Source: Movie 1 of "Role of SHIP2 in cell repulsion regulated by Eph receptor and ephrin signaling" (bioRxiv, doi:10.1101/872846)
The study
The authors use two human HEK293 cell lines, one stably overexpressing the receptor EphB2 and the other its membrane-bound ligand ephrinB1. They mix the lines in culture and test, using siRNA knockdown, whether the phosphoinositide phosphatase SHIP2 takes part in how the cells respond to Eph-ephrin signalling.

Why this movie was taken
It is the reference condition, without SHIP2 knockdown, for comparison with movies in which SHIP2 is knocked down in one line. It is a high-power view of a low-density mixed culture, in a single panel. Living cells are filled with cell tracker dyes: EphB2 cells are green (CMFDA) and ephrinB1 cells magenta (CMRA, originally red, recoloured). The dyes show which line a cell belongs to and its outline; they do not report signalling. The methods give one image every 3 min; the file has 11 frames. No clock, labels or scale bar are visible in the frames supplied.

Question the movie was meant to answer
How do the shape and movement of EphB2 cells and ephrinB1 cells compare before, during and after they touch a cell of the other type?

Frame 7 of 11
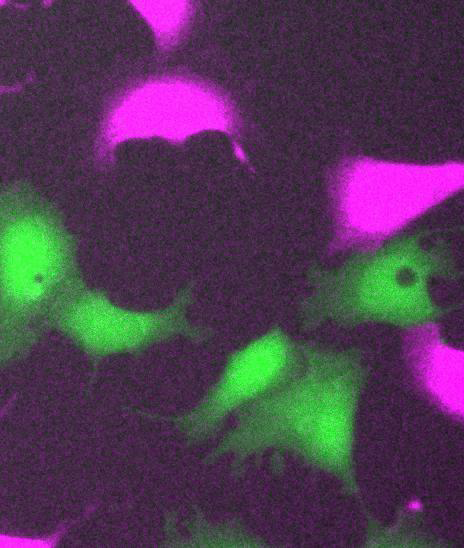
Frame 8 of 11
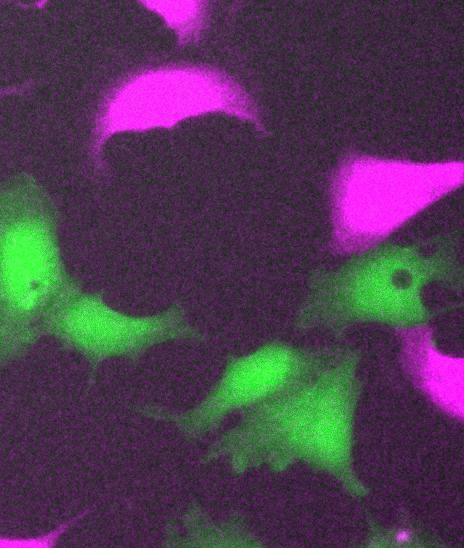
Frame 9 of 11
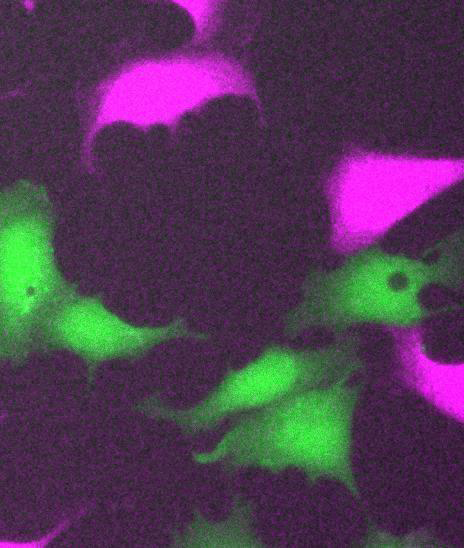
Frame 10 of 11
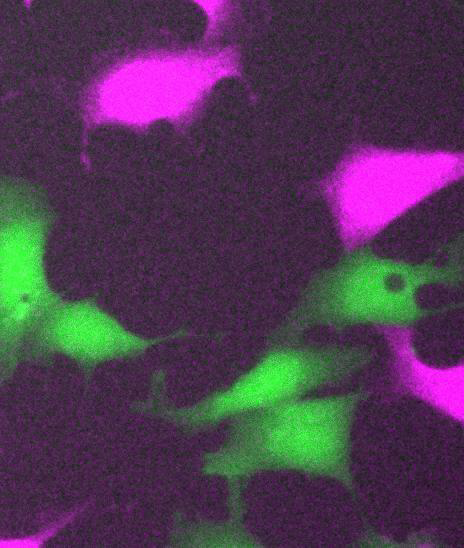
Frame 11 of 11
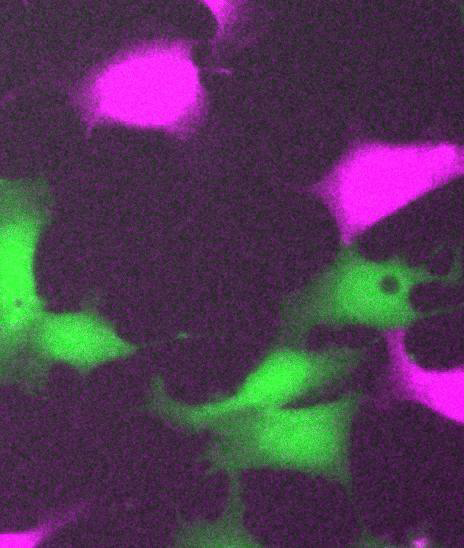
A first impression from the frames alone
Two ephrinB1 cells taper to points on the same still-spread EphB2 cell. Seen: both flanking ephrinB1 cells lose broad apposition and end as narrow corners at the EphB2 cell. The upper one has a straight to concave edge over a widening gap. The EphB2 cell does not collapse. Inference: repulsion may act over most of each ephrinB1 edge while one adhesion is retained as a tether. Two cells doing this on one partner makes chance less likely, but the EphB2 cell moving away could stretch both passively. The outcome differs from the quick separation of the central pair.

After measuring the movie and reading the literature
Repelling cell peels to a last contact
One of two ephrinB1 cells peels away from a shared EphB2 cell down to a point over about 12 minutes while the other narrows only to a blunt neck, which most likely is ordinary Eph-ephrin repulsion caught before release.

What cannot be tested comes first. These dyes fill the cytoplasm and show neither adhesion nor signalling, nothing was cut to test tension, and the movie stops before either contact releases. The cause of the shapes is therefore inferred.

What is seen is one EphB2 cell between two ephrinB1 cells. From frame 7 to 11 both contacts narrow, but only 1 of 2 ends as a point. The upper falls from about 51 to 15 px, peeling from right to left, at all three thresholds. The lower goes from about 34 to 23 px, almost all in the last interval, and remains a blunt neck. The gaps are at background in both dyes. Before frame 7 the upper pair is close but not clearly tight at stricter thresholds, so 'loss of broad contact' may describe a contact only recently re-made.

The EphB2 cell stays spread overall, but its edge withdraws about 29 px in the upper gap, against about 22 px for ephrinB1. In the lower gap only the ephrinB1 edge withdraws, about 46 px. So the ephrinB1 edge retracts in 2 of 2 gaps and the EphB2 edge in 1 of 2. Stretching alone does not explain this, though it may contribute below, where the contact moves left with the EphB2 cell.

Several results weaken the tether reading. Pointed ephrinB1 corners also occur without a partner: in Movie 3 before contact, and on the upper cell's other side in frames 10-11. A like-cell ephrinB1 contact in Movie 2 also thins to a thread. This partly meets the reader's refutation test; rates were not comparable. No other movie gave a measured heterotypic contact narrowing to a point (0 of 5); Movies 2 and 4 resemble it only partly by eye.

The paper reports local collapse to a concave surface, and Fig. 4A includes the upper pair without marking it. Earlier work on these lines reports transient flat or concave edges, 25 min mean contacts, N-cadherin where the lines touch and retraction fibres in gaps. Nearest is the frog-tissue study in which EphB/ephrinB detachment spreads along a boundary while existing contacts seem to resist. What remains new is only a contact-width time course for one EphB2 cell.

I judge this ordinary repulsion before release (about 70%), with stretching (15%) and unspecific reshaping (8%) as the main rivals. A spared adhesion is possible but unsupported. Interest is low.

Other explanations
(1) Stretching or steering by the EphB2 cell's leftward movement, about 15% as main cause, likely contributor at the lower contact. For: vacuole moves about 22 px left and the lower contact moves with it. Against: upper edges recede from each other; lower ephrinB1 edge retracts about 46 px beside a nearly still EphB2 edge.
(2) Ordinary reshaping or tail retraction of migrating cells, not specific to Eph, about 8%. For: free corners and like-cell thinning. Against, weakly: both edges of the upper gap withdraw. Like-cell repulsion is itself known here, so the like-cell case does not separate the two.
(3) A specialised adhesion spared from repulsion, about 5%. For: narrow contacts persist to frame 11. Against: narrowing still in progress. Not testable with cytoplasmic dye.
(4) Dye-free lamella still in broad contact, about 2%. Against: gaps at background. A sheet too thin to hold dye is not excluded.

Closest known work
Nearest: PMC3046958 (Rohani 2011, passages opened): EphB/ephrinB detachment spreads along the boundary, existing contacts seem to resist, one cell is last to detach, taut retraction fibres span gaps. Differs: Xenopus tissue explants.
PMC5550979 (Taylor 2017, passages opened): same HEK293 lines; 25 min mean EphB2-ephrinB1 contact, 84% collapse; N-cadherin where the lines touch, lower where apart; retraction fibres in gaps. Differs: narrowing of a live contact not measured in the passages read.
PMC6546932 (Wu 2019, passages opened): same lines; transient flat or concave edge on collapse. Differs: no contact-width time course in the passages read.
PMC5836524 (opened; search terms uninformative). PMC5988567 and PMC4398973 (abstracts only): adhesion and tension in contact inhibition of locomotion, other cells.
Left as new: only a contact-width time course for one EphB2 cell with two partners.

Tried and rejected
First lower-contact measurement: window truncated at x=400; redone in a check. EphB2 area by vacuole seed failed; redone by region, frame 11 still merged. Vacuole tracking in frame 1 is off target and unused. The lower-gap edge script stopped with an error at the highest threshold, so that gap has two thresholds only. Dim lamella sought and not found. Like-cell control in Movie 2: bridge 19 px to below threshold by frame 10 at threshold 25, non-monotonic, faint thread still visible by eye; rates not compared because geometry and scale differ. Not run: systematic count of heterotypic against like-cell contact shapes in Movies 4, 5 and 7. Not possible with these data: adhesion, force or signalling tests.

